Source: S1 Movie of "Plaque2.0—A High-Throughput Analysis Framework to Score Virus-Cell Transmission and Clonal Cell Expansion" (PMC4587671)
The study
The authors develop open-source software that finds and measures virus plaques (patches of infected cells) and cell colonies in low-magnification fluorescence images, and try it on several viruses and on cancer cell colonies.

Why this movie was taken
It is part of the comparison of two vaccinia virus strains, WR and IHD-J, on monolayers of monkey kidney BSC40 cells in 96-well plates. Columns: no infection, VACV-WR, VACV-IHD-J. Rows: semi-solid (agarose-gelled) medium above, liquid medium below. Each panel is a whole well stitched from four tiles, so tile borders can show; boxed areas are enlarged in insets (marked x4). Grey is transmitted light. Green is GFP, expressed by the virus from an early/late promoter, so it reports infected cells. Red is propidium iodide (PI), which marks dead cells. The printed clock runs from 2.5 to 50.0 hours post infection (hpi), about 0.5 h per frame if evenly spaced. Scale bar 1000 µm.

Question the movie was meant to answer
How does infection by each strain develop over time across the monolayer, and does the type of medium make a difference?

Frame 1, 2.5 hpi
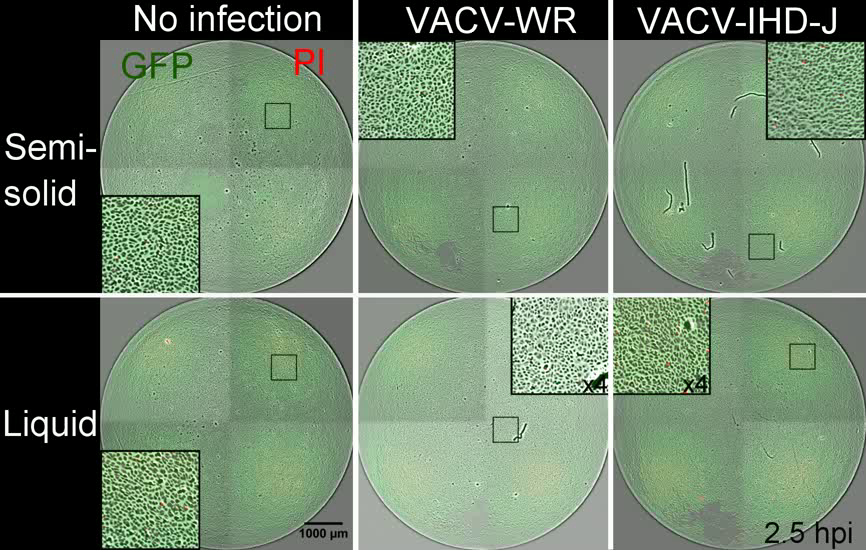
The BSC40 monolayers are confluent and show no recognisable infection yet: the insets show closely packed cells in all six wells, and the diffuse GFP-channel haze is just as strong in the uninfected wells, so it is background rather than viral expression. PI marks only scattered cells, controls included, which indicates a low baseline of death. The flat grey patches near the lower edge of some infected wells have lost all texture and follow square block outlines, so they are an image-coding effect and not areas where cells are missing.

Vaccinia replicates entirely in the cytoplasm. From other work, early genes are transcribed from the incoming core within the first hours, then DNA factories form and new virions are assembled. Some virions gain extra membranes and reach the surface, where those that stay attached are pushed into neighbouring cells on actin tails, while released ones travel through the medium. IHD-J releases far more than WR, largely because of a point change in the A34 envelope protein (PMC3605287).

The experiment sets these routes against each other. Gelled medium should restrict spread to neighbours and favour round plaques; liquid lets currents carry free virus, which could seed comet-shaped trails, especially with IHD-J. Any inoculated cells are presumably still in entry or early expression, with too little GFP to stand out.

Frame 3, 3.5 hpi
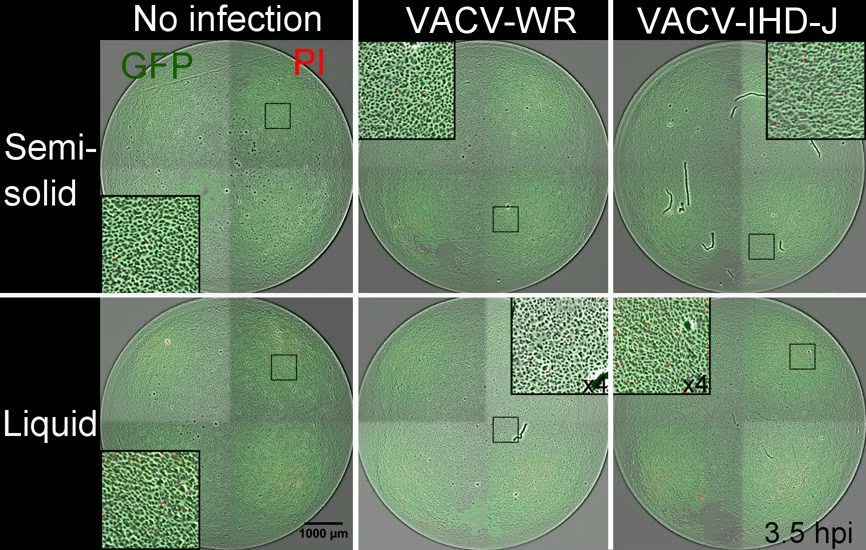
The infection is still silent at this resolution: no cell or cluster in any virus well stands out by GFP. The haze varies over the hour, but it does so in the uninfected wells too, so it doesn't report viral gene expression. Monolayer texture in the insets is unchanged, with no rounding or retraction. In other work, vaccinia cores are transcribing early genes by now and DNA replication is starting, so the inoculated cells are probably at this stage, with too little GFP to rise above background.

A few more PI-positive nuclei appear in the insets, but they increase just as much in the uninfected liquid well as in the virus wells. This fits low-level death from handling, or dye still reaching already leaky cells, rather than killing by virus.

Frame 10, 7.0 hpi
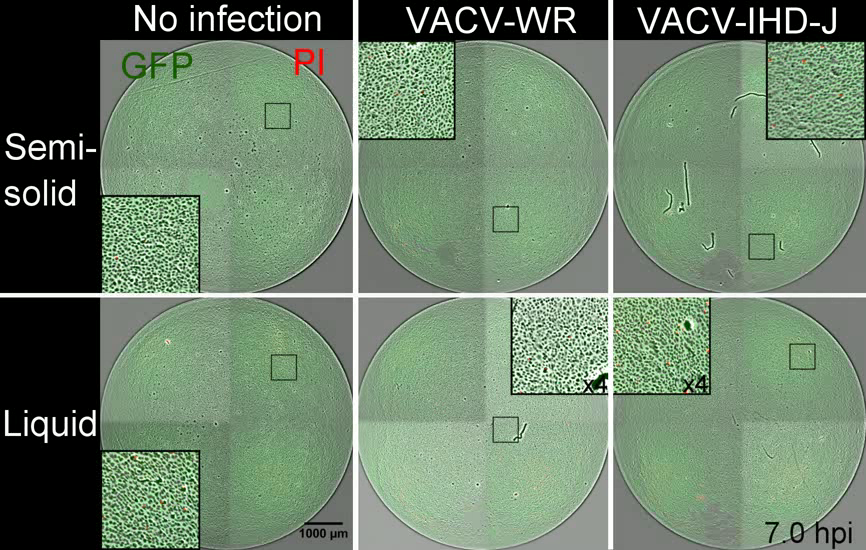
The infection is still in its first, hidden round. No cell or small cluster stands out by GFP in any virus well, and the haze again varies in the uninfected wells too. In other work, vaccinia by 7 h has DNA factories, late gene expression and the first new virions, so the few inoculated cells are probably already making GFP, but single cells are too dim and small to stand out here. With no visible foci, neither strain nor medium can yet be compared for spread.

The insets still show a closely packed monolayer, and PI-positive cells remain sparse with or without virus, so there is no sign of virus-induced killing.

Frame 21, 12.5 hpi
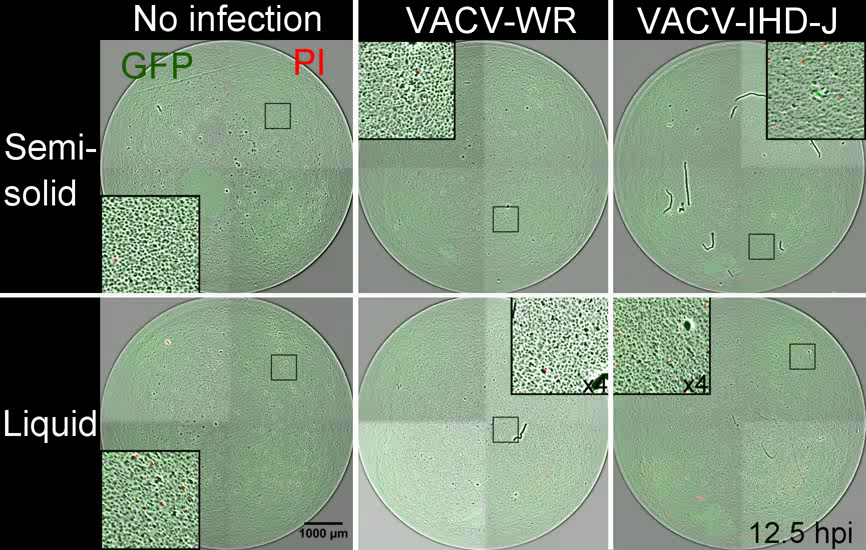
The first focus of infection has become visible. In the IHD-J well under gel, one cell in the middle of the inset showed faint GFP by about 9 h and has brightened steadily since, and fainter GFP is now beginning around it. The bright part is still only one or two cells wide, about 35-55 µm, but it sits in a patch of roughly 150 µm where cells look rounder and more refractile and have pulled apart. The founder cell has therefore probably already affected its neighbours, which could be the start of cell-to-cell spread, since the early/late promoter lets new recipients make GFP before they replicate viral DNA. PI does not concentrate there, so the cells are probably still intact and making virus.

The WR inset under gel also shows a small knot of loosened, more contrasted cells from about 11 h, with no clear GFP yet. In other work with WR in a related monkey kidney line, cells at the plaque front contract two to three hours before a late viral fluorescent marker can be seen (PMC2794559), so this is probably an early WR focus announcing itself by shape before GFP.

The liquid insets still look undisturbed. One focus per well cannot establish a strain or medium difference.

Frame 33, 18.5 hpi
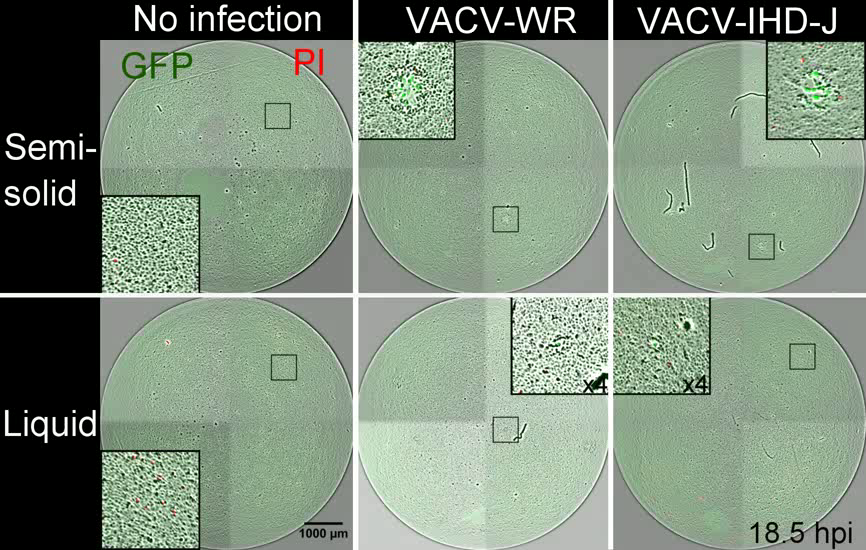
Infection is now spreading from cell to cell, and each of the four virus insets shows a focus. Under gel, the IHD-J focus has grown from one or two bright cells at 12.5 h to a GFP-positive group about 200-250 µm across, with a small bare gap opening inside it. The WR focus became GFP-positive only at about 14.5 h, some five hours after IHD-J, yet has nearly caught up in size. Their compact, roughly round shape fits transfer mainly to neighbours, and new recipients can light up early in their own infection. In other work, actin tails push surface virions outward, and early viral proteins make infected cells repel further virions toward uninfected ones (PMC3709573), which probably helps the fronts advance this fast.

A loosened rim with dark gaps surrounds both gel foci, most clearly with WR, suggesting that cells contract and lose contacts ahead of visible GFP. PI is not enriched there, so this is probably virus-driven shape change before death.

In liquid, the boxed foci emerged later and remain small: each has only one or two weakly GFP-positive cells, elongated with WR, inside a patch of cells that began to loosen about 15-17 h. No comet is visible yet, and one inset per condition cannot establish a medium effect.

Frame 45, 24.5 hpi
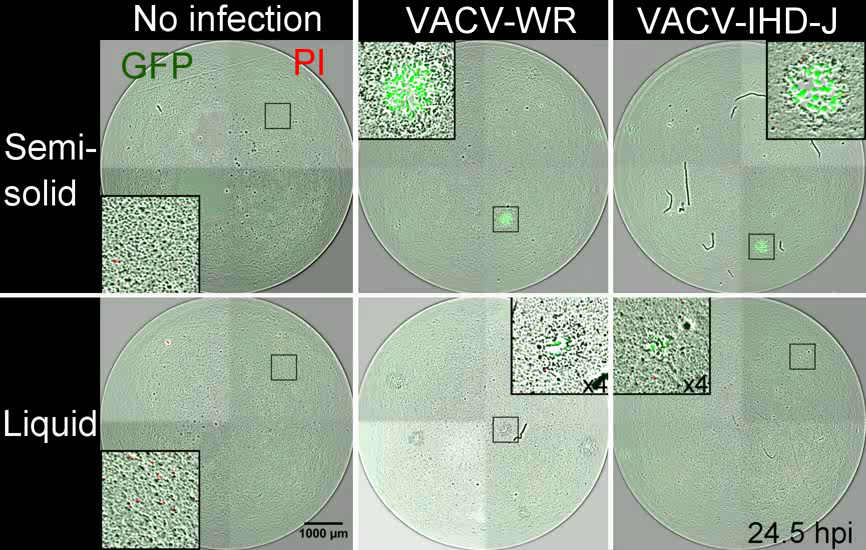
Infection is spreading steadily outward in both gel wells. The GFP-positive areas of WR and IHD-J are now about 350-400 µm across, so WR has caught up. Each edge advanced roughly 10–15 µm/h, about a cell width every two hours. That is faster than a full replication cycle per cell, fitting the virion repulsion proposed earlier. Many GFP-positive cells look stretched along radii, and the IHD-J centre is partly GFP-poor, probably through retraction. In other work, viral F11 promotes contraction, loss of contacts and migration away from the plaque centre (PMC2794559), while secreted viral growth factor VGF stimulates cells at the leading edge to move.

In liquid, the boxed GFP-positive cores have grown from one or two cells at 18.5 h to about 175 µm, so local spread is under way there too, several hours behind the gel. Around WR, however, the disturbed monolayer extends well beyond GFP. Similar disturbed patches appear elsewhere in the same well, two from about 19-20 h and four by now. Their scatter and emergence within a few hours suggest separate founders rather than a comet. Their outer cells may be newly infected with GFP below detection, as when cells at a plaque front contract hours before a marker shows, or uninfected and responding to VGF.

PI still isn't enriched, so deformation precedes detectable death.

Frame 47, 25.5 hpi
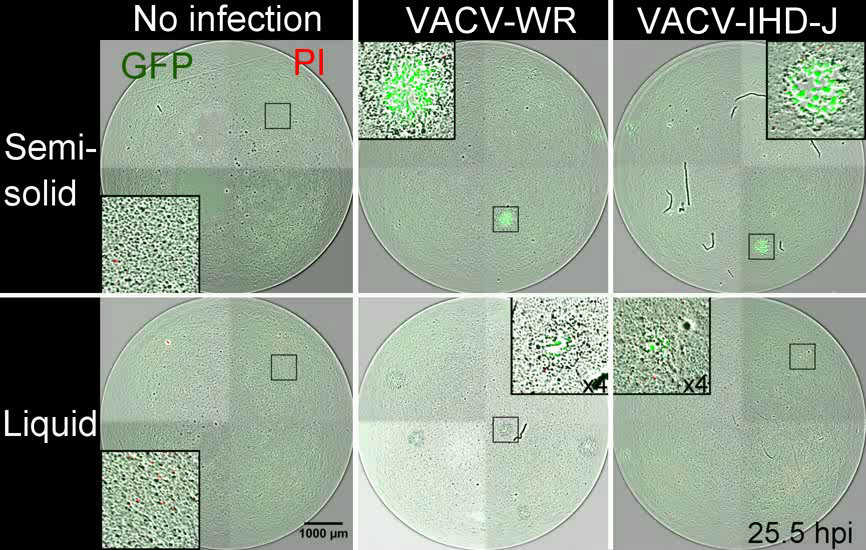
Infection keeps creeping outward under gel, with cells just beyond the old edge of both boxed foci turning GFP-positive. The gain in this hour is small, fitting the slow neighbour-to-neighbour front already described. The GFP-poor gap inside the IHD-J focus persists without PI enrichment, so retraction or detachment still explains it better than membrane-permeable death in place.

Each gel well also holds a second, dimmer GFP-positive focus near its side wall, already faintly present an hour ago and now easier to see. These lie about 3 mm (WR) and 4–5 mm (IHD-J) from the boxed foci, far beyond the reach of a front moving 10–15 µm/h. They are probably independent founder infections; their lower brightness could reflect a later start or poorer imaging at the edge.

In liquid, the GFP-positive cores barely change. The scattered WR patches remain compact, slightly clearer disturbances with no directional tail, so there is still no evidence of flow-borne seeding.

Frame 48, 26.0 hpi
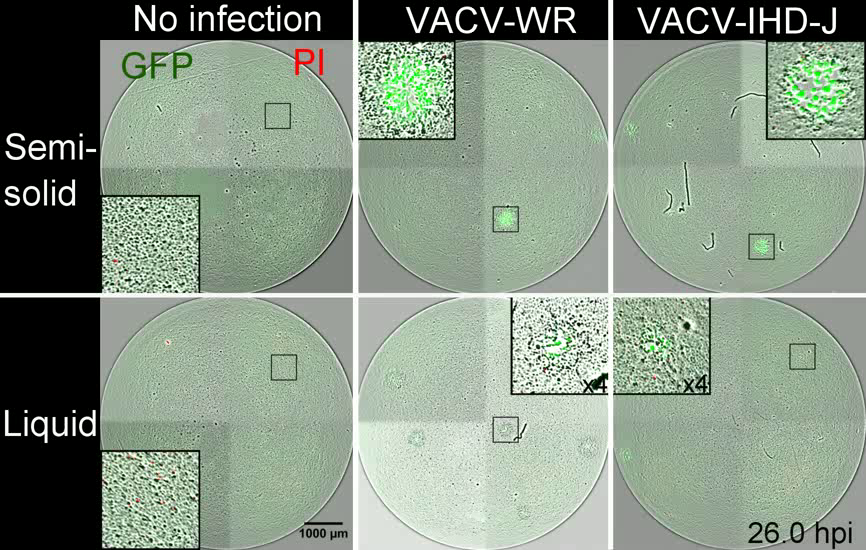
Infection has barely advanced in this half hour, as expected: a front moving 10-15 µm/h covers only 5-8 µm, less than one cell width. Under gel, the WR and IHD-J foci keep their size and GFP-poor gaps. Individual GFP-positive cells shift slightly in shape and position, so they are probably still contracting and moving. PI still doesn't gather in them, so the cells appear to keep intact membranes.

In liquid, the GFP-positive cores are essentially unchanged, and the scattered WR patches remain compact and roughly ring-shaped with no tail on any side. IHD-J also has a second small GFP-positive focus by the side wall, faint half an hour ago and now easier to recognise, about 5 mm from the boxed one. It is probably another founder infection. Seeding by released virus cannot be excluded, but no chain of smaller foci links the two.

The changed brightness of whole tiles is illumination, not viral expression.

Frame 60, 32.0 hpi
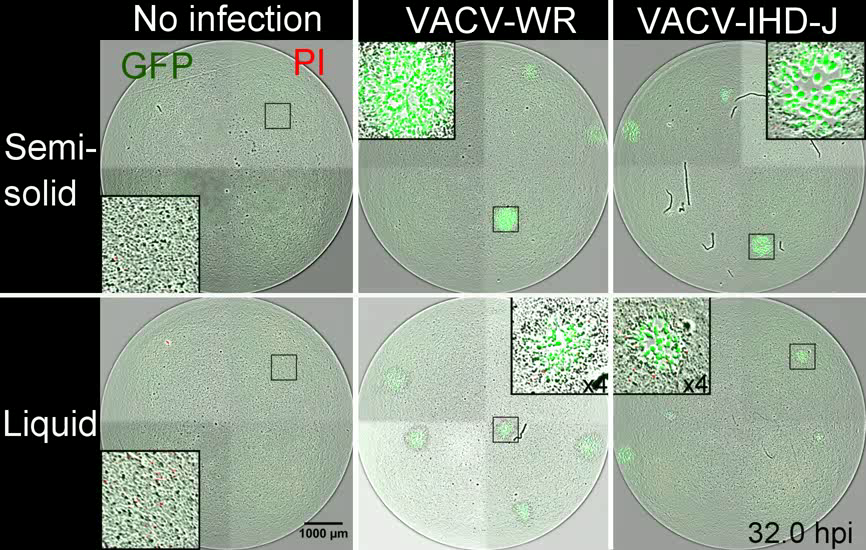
Infection keeps spreading from neighbour to neighbour. Under gel, the GFP-positive area of the boxed WR focus has grown from about 430 to at least 600 µm and now fills its inset, while IHD-J nearly does. Both fronts still move at roughly 12-16 µm/h.

In liquid, the WR core has about doubled to 400 µm, mostly after 29 h, and the scattered patches become clearly GFP-positive too. GFP is filling in zones that were already disturbed, so many of those outer cells were probably infected but below detection, though VGF-driven movement may add to the effect. IHD-J reaches about 330 µm and, as under gel, opens a GFP-poor centre. Without PI enrichment, this again suggests retraction or detachment.

Small new foci become recognisable under gel with both strains, and two in the IHD-J liquid well, late in the interval. The liquid ones could be seeded by released virus, but late foci under gel make slow founders equally plausible. No comet tail has formed.

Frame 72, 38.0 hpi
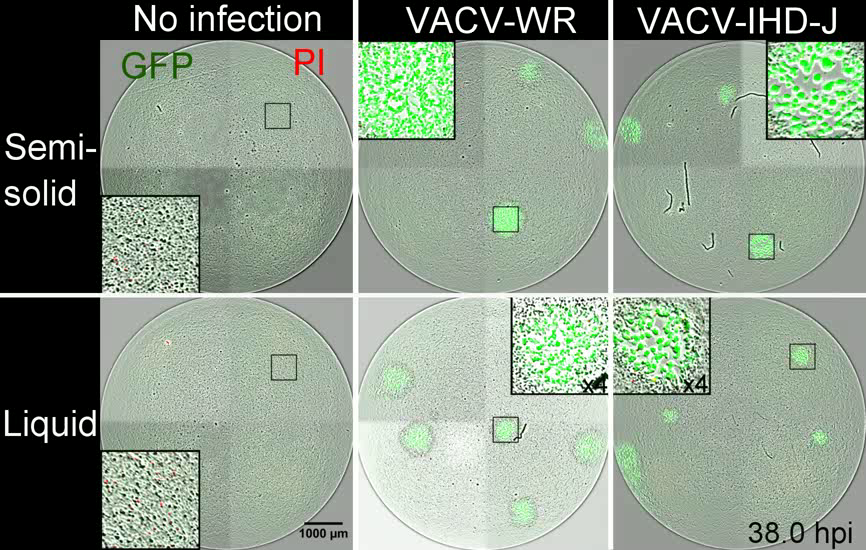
Infection keeps spreading between neighbours in every virus well, but IHD-J in liquid now shows a sign of a second route. Its side-wall focus, compact at 32 h, stretches in one direction along the wall from about 35 h and is now about 1.4 mm long, several hundred micrometres beyond its old edge. A front moving 10-16 µm/h would add under 100 µm per side, so released virions drifting in the medium probably seeded cells beyond it. This may be the first comet, though merging with an unseen neighbouring founder is possible. The other IHD-J liquid foci stay roughly round, as do the WR ones, except that a small second patch becomes GFP-positive between one WR focus and the nearby wall. It could be a late founder or limited release from that focus.

Under gel, the WR focus outgrows its box, and both boxed liquid foci have enlarged. IHD-J foci contain bulky GFP-positive bodies separated by wide bare gaps, whereas WR keeps a finer mesh. These bodies are probably contracted cells or clumps; fusion cannot be judged here.

A few PI spots now overlap GFP-positive cells in the virus insets, most clearly one cell at the edge of the boxed IHD-J focus in liquid, so some infected cells may be losing membrane integrity. They are a small minority: most GFP-positive cells exclude the dye.

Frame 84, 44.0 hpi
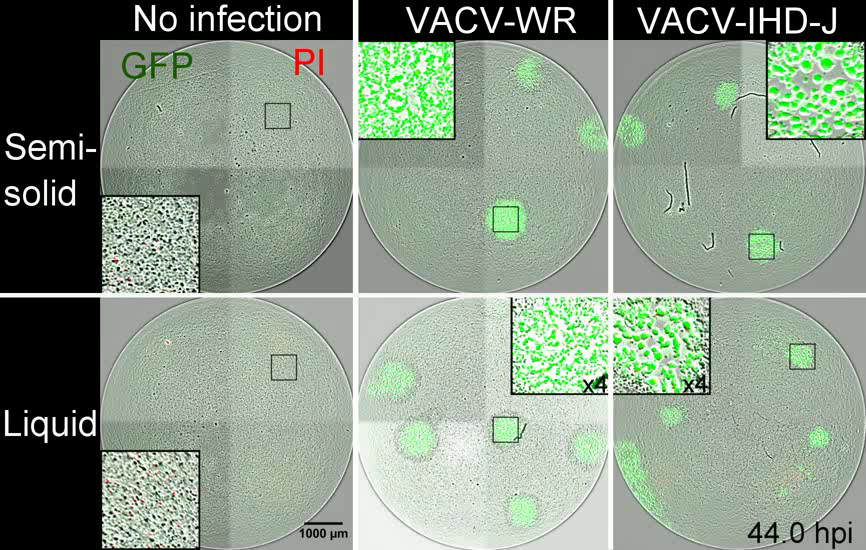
Released IHD-J virions are probably now seeding infection through the liquid medium. The side-wall focus has lengthened along the wall to about 2.4 mm, a gain of roughly 1 mm in 6 h, much faster than neighbour-to-neighbour spread allows. Faint, scattered GFP-positive patches also appear beside two other foci from about 42 h: mostly below the one near the opposite wall, and on one side of the boxed focus. Such largely one-sided satellites strengthen the comet reading over merging founders. Their scatter fits currents carrying virus, and their dimness fits recent infection. In other work, IHD-J's A34 variant enhances release of virions from the cell surface, and convection disperses released virus into satellite plaques under liquid (PMC3605287).

Under gel, both strains keep compact foci. The boxed WR focus reaches about 1.1 mm and IHD-J about 900 µm, so gel appears to block long-range seeding while direct spread continues. WR foci in liquid also stay mostly round; the one that looks broadened toward the wall has met the small second patch beside it.

Gaps widen among WR cells, and IHD-J cells form larger rounded bodies, suggesting continued contraction or clumping. The PI-GFP overlap at the edge of the boxed IHD-J liquid focus persists, with a few others in each virus inset, but most infected cells still exclude the dye.

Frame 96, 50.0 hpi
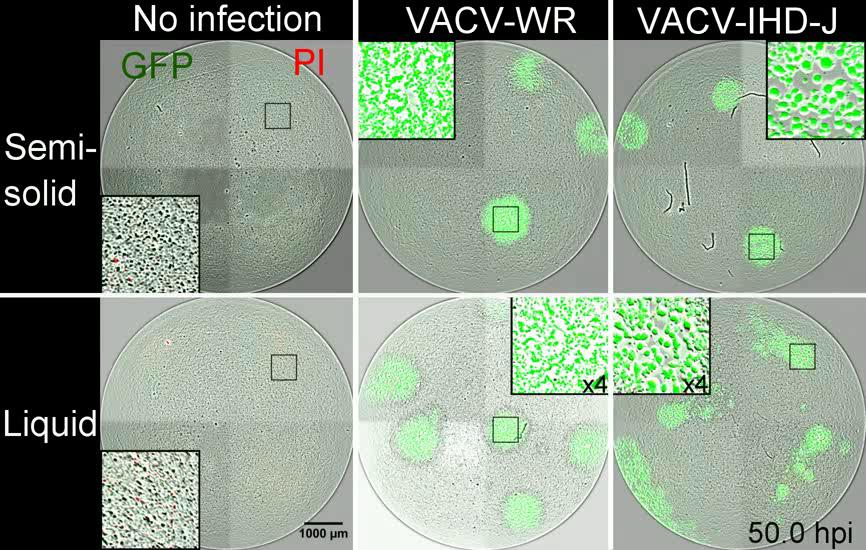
Released IHD-J virions are now probably founding infections downstream of every large focus in liquid, so the comet reading firms up. The boxed focus has a broad tail that runs roughly parallel to the nearby wall, the mid-well focus gains a line of small satellites on its inner side from about 46 h, and the satellites beside the focus near the opposite wall grow and begin to merge with it. A small isolated patch also appears between foci. The trails of the two foci on opposite walls run toward the same end of the well, the boxed one toward the other end, and the mid-well one inward, so local convection probably carries the virus rather than one sweep across the well. Satellites also expand after they appear, so each seeded cell seems to start its own neighbour-to-neighbour spread.

Under gel, both strains still make compact foci: the boxed WR focus reaches about 1.2 mm and IHD-J about 1 mm. Over these 6 h the boxed IHD-J front is slower, about 10 against 15 µm/h, but another IHD-J gel focus also moves at about 15, so this need not be a strain difference. WR in liquid stays mostly round, but one focus develops a small one-sided bulge where cells were already loosened, and at least one tiny disturbed spot appears between foci, perhaps from limited release. Obvious long-range spread here therefore occurs only with IHD-J in liquid.

Infected cells are contracted and widely separated, yet only a few GFP-positive cells take up PI, so loss of contacts still precedes membrane failure in most of them.

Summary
Vaccinia spreads through BSC40 monolayers by two routes: local transfer, which in other work uses actin tails and repelled virions, and release into the medium. A few inoculated cells found infections that stay hidden until one cell in the IHD-J gel well shows GFP by about 9 hpi; WR under gel follows at about 14.5 hpi, and by 18.5 hpi all four virus insets hold a focus. Cells loosen and contract before GFP is visible, clearly so for WR. Under gel, fronts then advance about 10–18 µm/h, and the boxed foci reach about 1.2 mm (WR) and 1 mm (IHD-J) by 50 hpi. In liquid, the boxed WR focus emerges later, and WR foci also stay mostly round. IHD-J in liquid departs from this after about 35 hpi: one focus elongates along the wall to about 2.4 mm by 44 hpi, satellites appear beside others from about 42 hpi, and trails extend from every large focus by 50 hpi, probably because currents carry released virions to new cells. Infected cells contract and separate, while only a few GFP-positive cells take up PI, so loss of contacts precedes detectable membrane failure in most of them. Uninfected monolayers stay intact.

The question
The movie partly answers it. Under gel, both strains grow compact foci by local spread at overlapping front speeds (25.5, 32.0 and 50.0 hpi). In liquid, WR stays mostly round, with one small bulge, one second patch that merges and at most faint isolated spots, whereas IHD-J forms mostly one-sided trails and satellites (from about 35 hpi, clearest at 44.0 and 50.0). Medium therefore matters strongly for IHD-J and little for WR's plaque shape. This agrees with a simulation in which cell-free spread on a flow gives IHD-J satellites and comets, while WR must shed far less free than cell-associated virus (PMC4863613). The boxed liquid foci became visible later than the boxed gel ones, but other gel founders were as late. Release and convection explain the pattern well but are not seen directly. With one well per condition and few founders, the movie cannot establish how general the differences in timing, plaque number or speed are.

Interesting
1. Cell shape changes before GFP. WR cells under gel loosen at about 11–12.5 hpi, before clear GFP at 14.5, and around WR foci in liquid the disturbance extends beyond GFP at 24.5–25.5 hpi and is filled in by 32.0. In other work, cells at WR plaque fronts contract two to three hours before a viral marker is seen, and need F11 to do so (PMC2794559). Outer cells may thus be infected below detection, or uninfected and responding to VGF. The sequence is fairly certain, the cause is not. Test: early-antigen staining at 25 hpi, and VGF-deleted virus or EGFR inhibition.

2. IHD-J-infected cells form bulky, separated bodies in both media, while WR cells keep a finer mesh. This could be stronger contraction, clumping or fusion; IHD-J's haemagglutinin (A56), which helps restrain fusion, is worth checking. The difference is clear in these wells, the mechanism a guess. Test: membrane and nuclear labels at high magnification, sequencing, gene swaps.

3. IHD-J tails point in different directions within one well: two along opposite walls toward the same end, one toward the other end, one inward. This suggests local convection cells. I am moderately confident; unseen founders could contribute. Test: tracer beads, controlled tilting or rocking, and antibody that neutralises released virions, which should remove satellites but spare round foci.

